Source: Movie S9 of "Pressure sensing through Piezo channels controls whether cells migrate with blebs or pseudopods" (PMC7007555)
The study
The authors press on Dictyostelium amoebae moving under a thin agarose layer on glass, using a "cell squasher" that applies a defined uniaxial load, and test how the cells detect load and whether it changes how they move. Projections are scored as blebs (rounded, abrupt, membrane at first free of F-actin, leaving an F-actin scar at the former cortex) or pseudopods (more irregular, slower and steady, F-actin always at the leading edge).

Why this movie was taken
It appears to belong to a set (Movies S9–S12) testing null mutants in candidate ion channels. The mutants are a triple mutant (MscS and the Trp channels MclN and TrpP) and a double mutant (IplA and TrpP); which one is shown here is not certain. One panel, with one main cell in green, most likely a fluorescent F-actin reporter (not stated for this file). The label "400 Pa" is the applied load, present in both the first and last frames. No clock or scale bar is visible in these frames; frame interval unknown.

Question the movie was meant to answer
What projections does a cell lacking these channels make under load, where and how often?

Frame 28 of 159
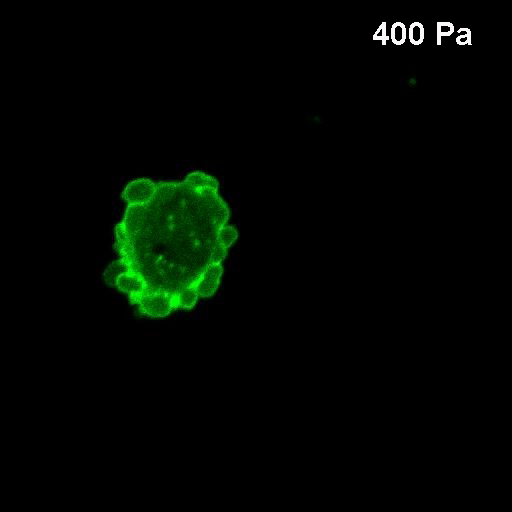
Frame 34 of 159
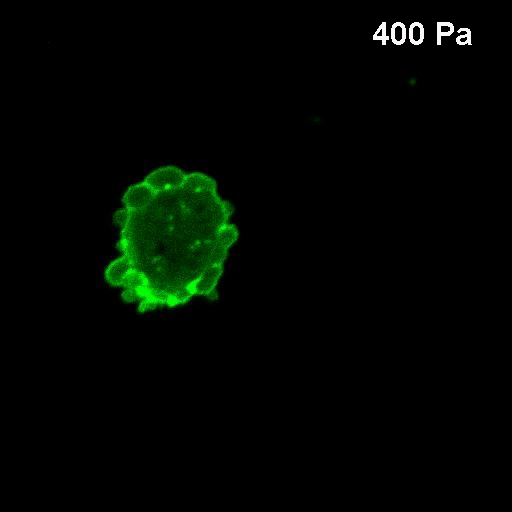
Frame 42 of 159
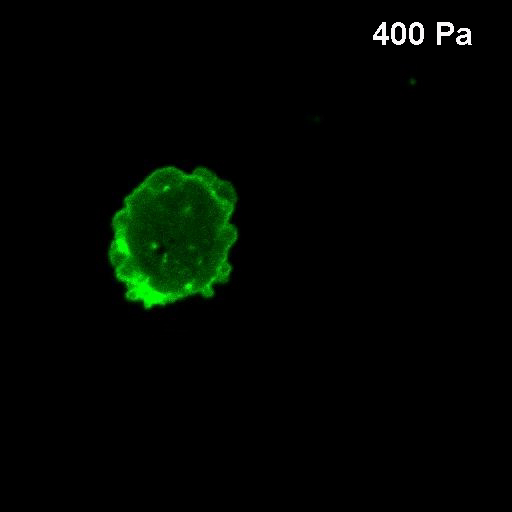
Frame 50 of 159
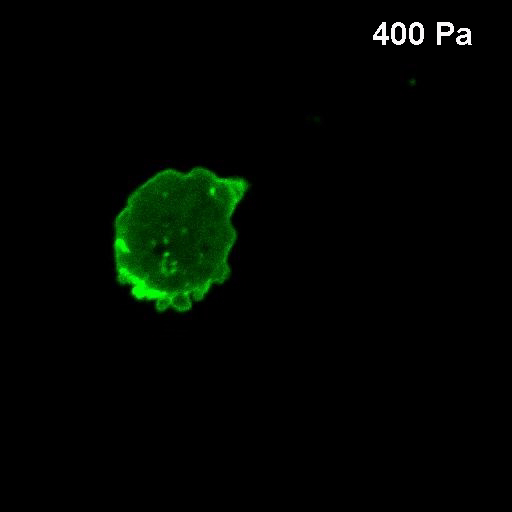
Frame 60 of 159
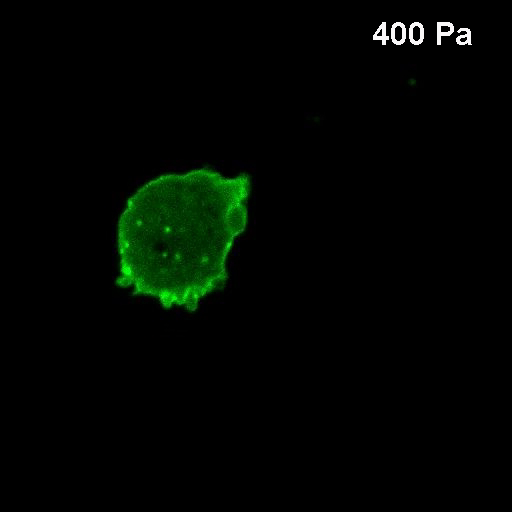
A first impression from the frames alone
Some internal F-actin spots appear to be remnants of bleb scars rather than newly made endocytic sites. Seen: the scar under the upper-end bleb collapses to one bright spot by frames 34-37. A spot stays at nearly the same place at frames 41, 42 and 46 and is still faintly visible at 50-55, by which time it lies inside a smooth, absorbed edge and looks like any other internal punctum. The spot at the tip's base (frames 46-50) lingers in the same way. Known: scars are normally described as disassembling. Inference: part of the old cortex becomes compact, outlives the scar and is carried into the cell body, so the internal spots may have at least two origins. The notes treat scar spots and internal spots separately.

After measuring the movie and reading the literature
Scar spots brighten in place, then fade
In one squashed amoeba, bright actin dots appear on the old cell edge left behind by blebs, but they mostly brighten in place and then fade near the edge, with no sign that they become the dots seen deep inside the cell.

When a Dictyostelium cell blebs, its old cortex stays behind as an actin scar. The first reader saw scars shrink to a bright dot that seemed to be carried inside, and proposed that some internal spots are pieces of old cortex.

What speaks against my own reading comes first. Scar dots are not kinetically the same as interior puncta: they last 10 images at half height against 7 (9 vs 39 spots, p=0.0007). Three of 15 grew while nearby signal fell, one by enough for full compaction. The tip scar lost some signal as its dot grew. And the direct tests, photobleaching and clathrin or Arp2/3 co-imaging, cannot be run on this file.

The dots are real in 3 of 3 named scars, unclipped and followed through every distinct image. In two of the three they doubled while the rest of the scar held steady: 600 to 1168 with rest 2028 to 2142 at the upper end, 580 to 1255 with rest 1925 to 2077 at the flank. Across 15 scar spots, 12 grew without local loss, where synthetic compaction gave an equal loss; this wider test is noisy. The scar usually fades around a dot that has already formed, which looks like collapse in still frames.

The dots were not seen to become deep puncta. None of 43 tracks born near the edge ended deeper than 28 pixels. The upper-end dot falls to noise by frames 47-49; the faint dot at 50-55 lies 4-7 pixels away and rebrightens. The tip dot does fade as late as 55, as the reader said, and then goes. The edge moves outward past nearly stationary dots, so they appear absorbed.

Half-height duration equals that of other spots born near the rim (10 vs 10 images). I therefore read most scar dots as transient actin assemblies formed in place, about 0.6 likely, for this one cell. Whether they are endocytic is untested; brief WASP and Arp2/3 bursts at basal clathrin pits are known in Dictyostelium (PMC5800805). One dot (199,189) emerges from a shrinking patch and may be a remnant, though it is gone by frame 39.

Scars may favour such dots: 35 against 16 expected in a loose count, but 12 against 8.3 in a strict one. Other movies give 1/13, 1/19 and 0/4 scars; the same-mutant movie S10 was too coarse to score. The paper reports scar decay but not these dots in the text passages and figures opened.

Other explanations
1) Compacted scar remnant (reader's idea): about 0.2 for a minority or part of the spots, low as the general rule. For: 3 of 15 spots with local loss; tip and late upper-end redistribution; spot (199,189) emerges from a shrinking bright patch with little rise of its own; slower decay than interior puncta. Against: 12 of 15 without local loss; none traced to deep puncta.
2) Scar-promoted assembly (a version of the best explanation in which the scar itself raises the chance): about 0.2. For: 35 vs 16.1 loose (p=3e-5); strict 12 vs 2.7 for other rim (p=3e-5). Against: strict 12 vs 8.3 for interior (p=0.13); almost absent in S11, S3, S4; rim detection is biased.
3) Bleb-neck fold or oblique cortex in a single optical slice: about 0.15. For: some automated spots lie at bleb corners; rim spots as a class last longer. Against: named spots are round, mid-scar, and rise and fall.
4) Clipping, duplicate frames or drift: rejected for the three named spots.

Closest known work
PMC5800805 (opened at passages) is the nearest for transient puncta: in Dictyostelium, basal clathrin pits get a 3-4 s WASP burst, and Arp2/3, just before internalization. Same: brief spots at the cell surface. Differs: TIRF of clathrin, WASP and ArpC4, not LifeAct; no scar spots in the passages read.
PMC7007555 (opened; source): scar decay and coronin on scars; no spots.
Abstracts only: PMC9564287 (actin assembles de novo at wounds, independent of cortical flow), PMC12699424 (old cortex 'completely degraded'), PMC9037949 (myosin II and cortex rupture).
Left as new: only the description, in one cell, of transient spots on bleb scars that mostly grow in place.

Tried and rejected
First crops were misplaced because preview sheets are cropped; corrected in 5-6. My earlier claim of identical kinetics with interior puncta rested on track length (8 vs 9 images, p=0.24); half-height width contradicts it, so it is withdrawn. General compaction: not supported (12 of 15), but not excluded for 3 of 15. Transfer inward: 0 of 43. Scar enrichment: detector-dependent. The strict detector found the tip spot but missed the upper-end and flank spots, so it undercounts. S10 could not be scored.

